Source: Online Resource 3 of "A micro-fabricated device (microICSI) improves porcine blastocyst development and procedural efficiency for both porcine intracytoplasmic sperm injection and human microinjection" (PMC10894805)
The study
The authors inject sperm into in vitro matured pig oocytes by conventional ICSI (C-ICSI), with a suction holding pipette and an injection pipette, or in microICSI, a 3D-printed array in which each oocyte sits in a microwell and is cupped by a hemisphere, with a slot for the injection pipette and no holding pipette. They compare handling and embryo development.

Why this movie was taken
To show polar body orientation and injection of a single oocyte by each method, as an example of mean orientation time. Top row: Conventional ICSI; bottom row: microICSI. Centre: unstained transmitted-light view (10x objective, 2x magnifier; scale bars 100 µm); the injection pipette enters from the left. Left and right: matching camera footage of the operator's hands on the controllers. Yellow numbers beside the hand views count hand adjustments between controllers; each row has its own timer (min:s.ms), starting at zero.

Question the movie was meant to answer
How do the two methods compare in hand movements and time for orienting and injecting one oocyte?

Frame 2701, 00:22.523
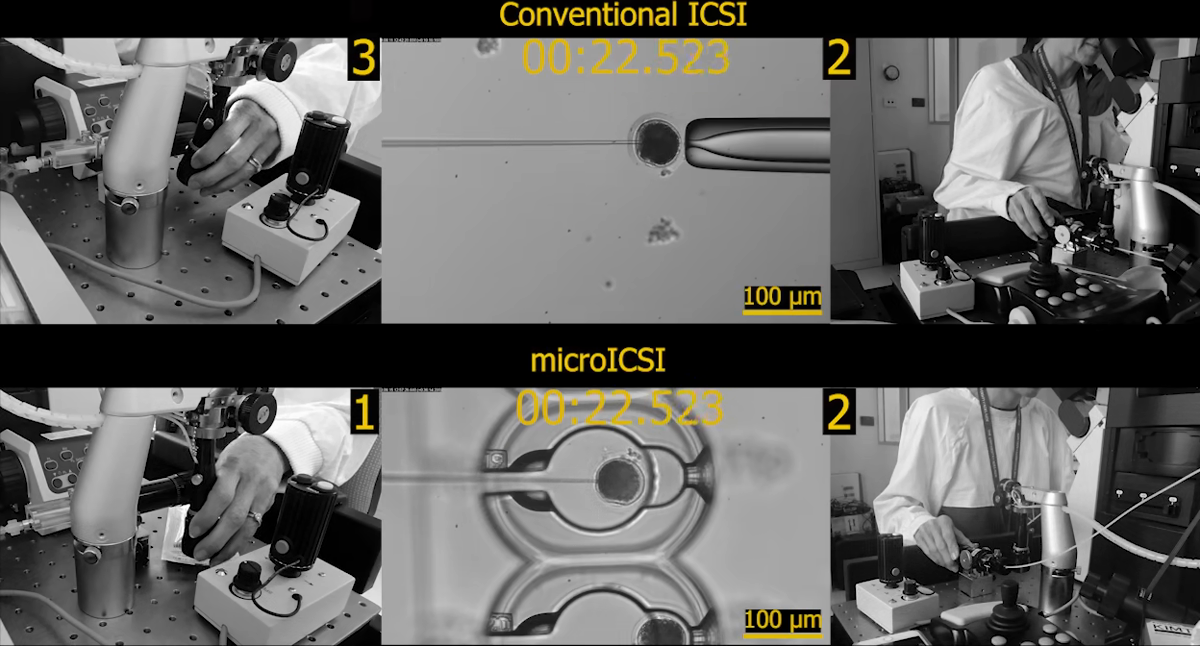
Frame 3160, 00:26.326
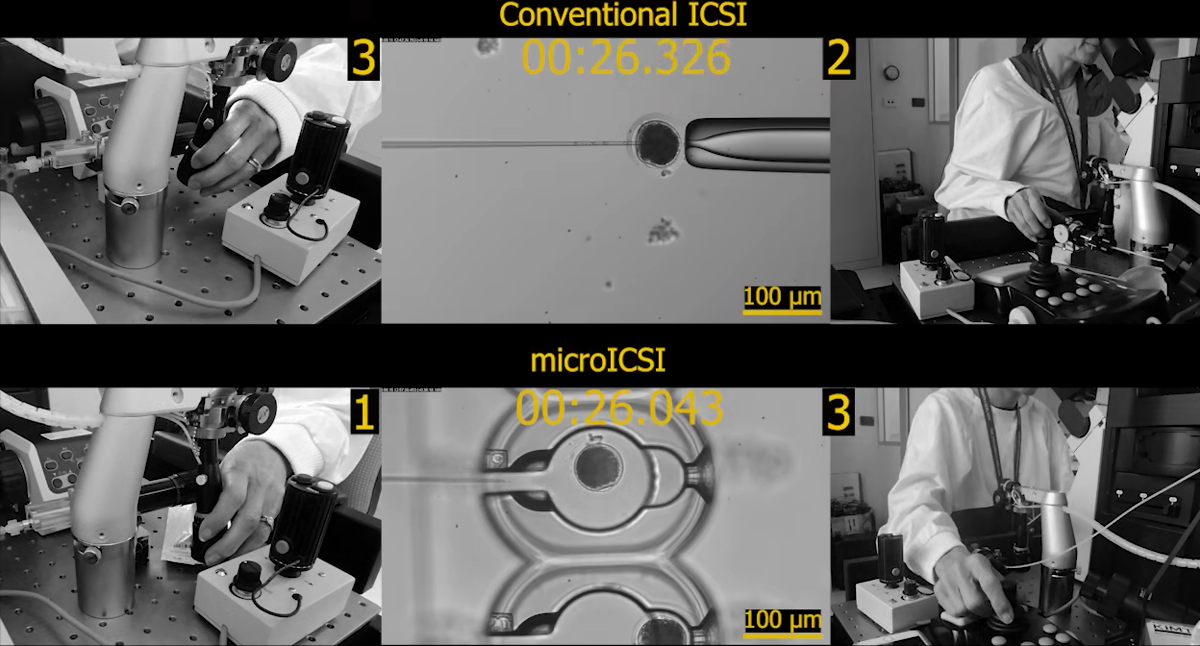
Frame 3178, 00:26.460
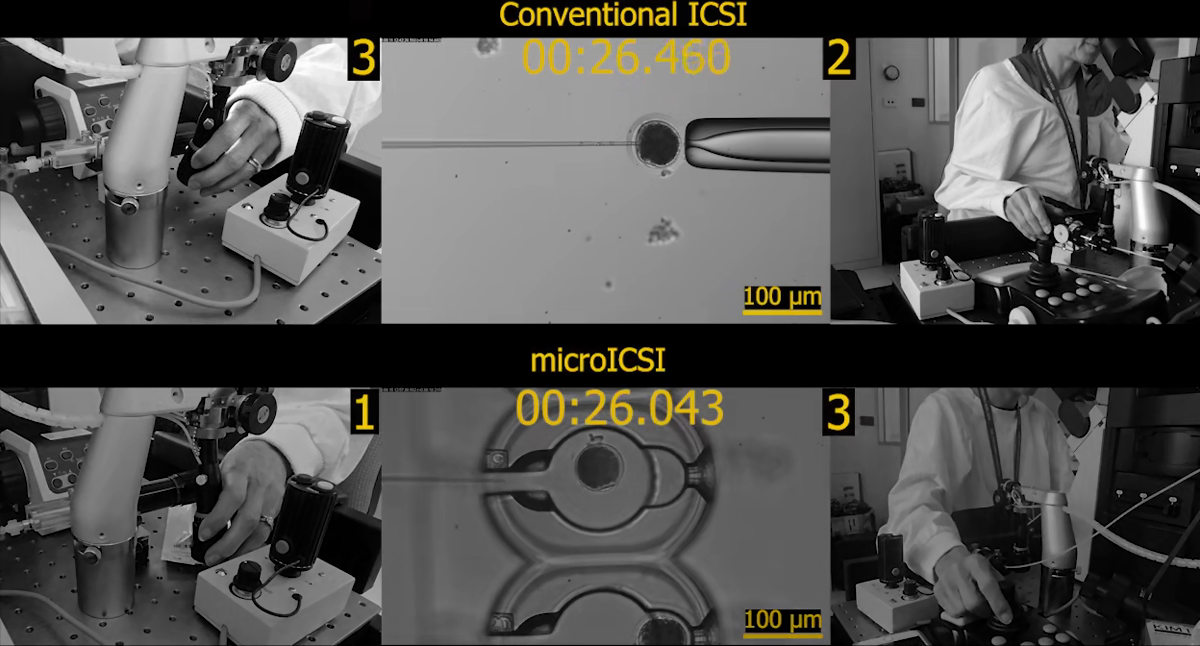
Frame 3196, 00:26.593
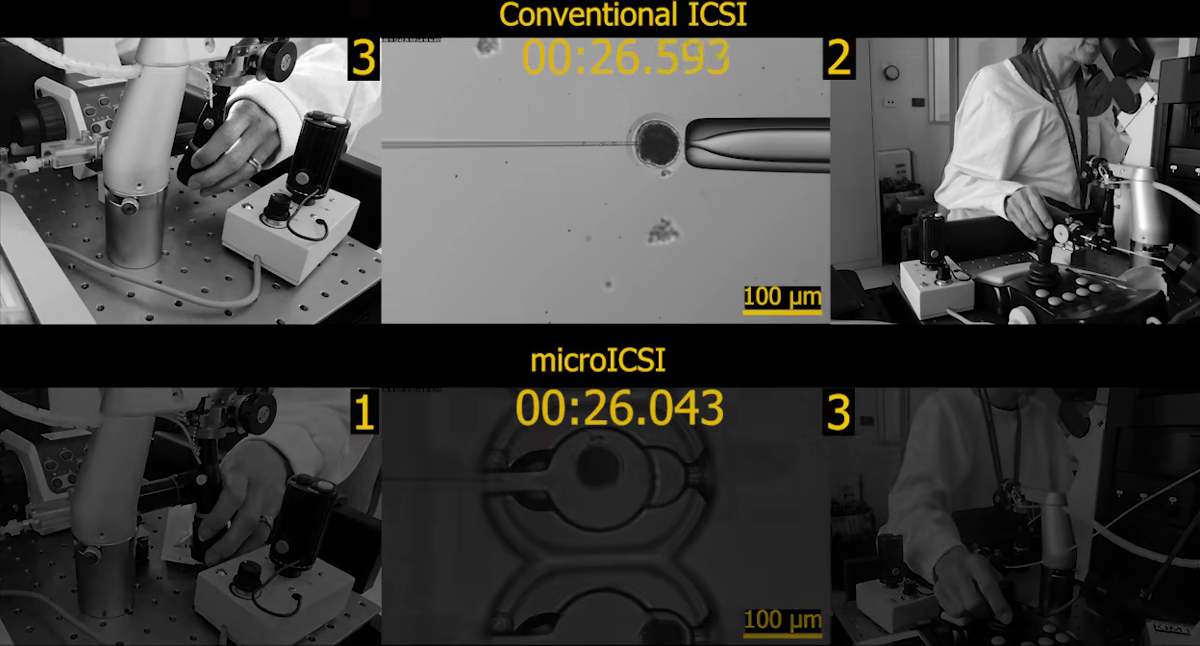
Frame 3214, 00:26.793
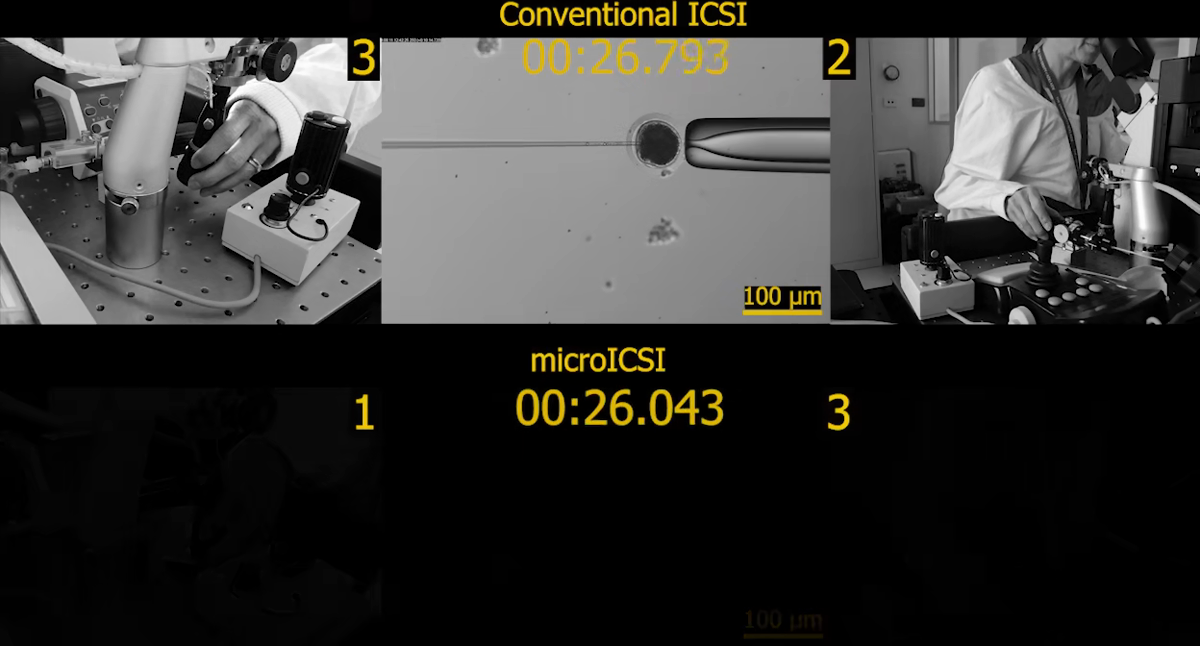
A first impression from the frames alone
Released oocyte moves back into the well against the needle's direction. The oocyte sits at the slot mouth at 23.390 and 24.391, but at 25.459 it is round and near the middle of the well while the needle has retreated. The return is roughly 70 µm by the short-reading scale bar, more than one ooplasm width. Established physics: at this scale inertia is negligible, so a freed cell stops almost at once. Zona recoil should move it only about as far as it was deformed. Inference: an outward flow from the needle, such as continued expulsion as the tip cleared the zona, may have pushed it back. Alternatives are large deformation in the slot mouth or a final needle push before detachment. If it was expulsion, some injected fluid, and possibly the sperm, could have been lost outside the cell.

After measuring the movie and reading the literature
Needle simply pushes the injected egg back
After injection the egg returns to the middle of its well mainly because the operator brings the needle forward again and nudges it there, as the paper's Methods say, and no fluid jet is needed to explain it.

The first reader saw the injected pig oocyte at the slot mouth at 24.4 s and near the middle of the well at 25.5 s. Because the needle seemed to be withdrawing, the reader inferred an outward jet, with possible loss of fluid or sperm. Flow cannot be tested in this footage: there are no tracers and the compressed background is nearly frozen. The motion of oocyte and needle can be.

The return is there. Relative to an unmoving array, the oocyte's free edge travels 58 px, about 75 µm by the drawn bar. But the stills skipped a reversal of the needle. Between 24.2 and 24.7 s the tip backs out and the oocyte eases out of the slot mouth by about 8 px, slowing as it goes. From about 24.8 s the tip comes forward again. Once it reaches the zona, oocyte and tip move right together and stop together at about 25.4 s; the oocyte then stays, within 2 px, when the needle leaves. This phase holds 48 of the 58 px. The clear band between tip and ooplasm is about as wide as the zona on the free side, so it need not be a fluid gap.

Push-back by the advancing needle was seen in 3 of 3 releases. In Online Resource 2, another pig oocyte shifts only 2-3 px in the slot, then 33 px with the advancing needle. In Online Resource 4, a human oocyte stays within 1 px while the needle leaves the slot entirely, then moves about 74 px with the re-entering needle. In these two, release alone did not return the oocyte.

The Methods state the step: the pipette was drawn back through the slot 'before gently pushing the oocyte back to the middle of the well with the pipette'. No figure plots it.

What goes against a purely mechanical push is the first easing, 8-10 px, away from a retreating tip. It was seen at that size in 1 of 3 releases. Elastic relaxation of an oocyte wedged in the slot is the simplest reading, but it is inferred and untested, and a small contribution from expelled fluid is not excluded. The footage gives no evidence of lost fluid or sperm. The finding is an ordinary handling step, described in the source paper, misread because of sparse stills.

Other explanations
1. Jet or continued expulsion drives the main return (under 3%). For: a visible gap between tip and ooplasm; easing away from a retreating tip. Against: the gap during the push is about the zona thickness; with the tip 14-25 px clear (frames 2953-2993) the oocyte only creeps at 1 px or less per kept frame; it stops when the tip stops. Flow itself could not be tested.
2. Elastic recoil alone (about 2% for the whole). At most the first 10 px, 17% of the path. Resources 2 and 4 show oocytes staying in the slot after release.
3. Small expulsion contributing to the first 8-10 px (about 10-15%). Not excluded; the lack of equal easing in the other two releases leaves elastic relaxation unproven too.
4. Stage movement or splice. Rejected: 0.0 px array shift and a continuous path.

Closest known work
PMC10894805 (source, opened): states this step; it gives no trajectory, and nothing biologically new is left. PMC9365896 (opened, passages only): the earlier pod-and-garage device for mouse oocytes, also injected without a holding pipette; the passages read do not describe a push-back after withdrawal. PMC3855702 (not opened; search abstract only): agarose wells for Ciona egg injection, noting that needles must be easily introduced and withdrawn; different system.

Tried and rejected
Automatic needle-tip tracking fails once the tip lies against the dark oocyte edge (frames 3001-3033) and once the needle leaves the scanned rows (3041-3073); those positions were read by eye. The first trackers for Resources 2 and 4 locked on to a fixed wall and slot and were discarded; the replacement follows the oocyte's free edge and agrees with the frames by eye. In Resource 4 its match score falls to about 0.73-0.83 during the push, so that distance is approximate. A search for flow by frame differences in the free well was uninformative, since the compressed background is almost frozen. A small speck keeps its place beside the zona at the needle site after release (frames 3041-3145); it may be debris or a zona mark, cannot be identified, and was not pursued.

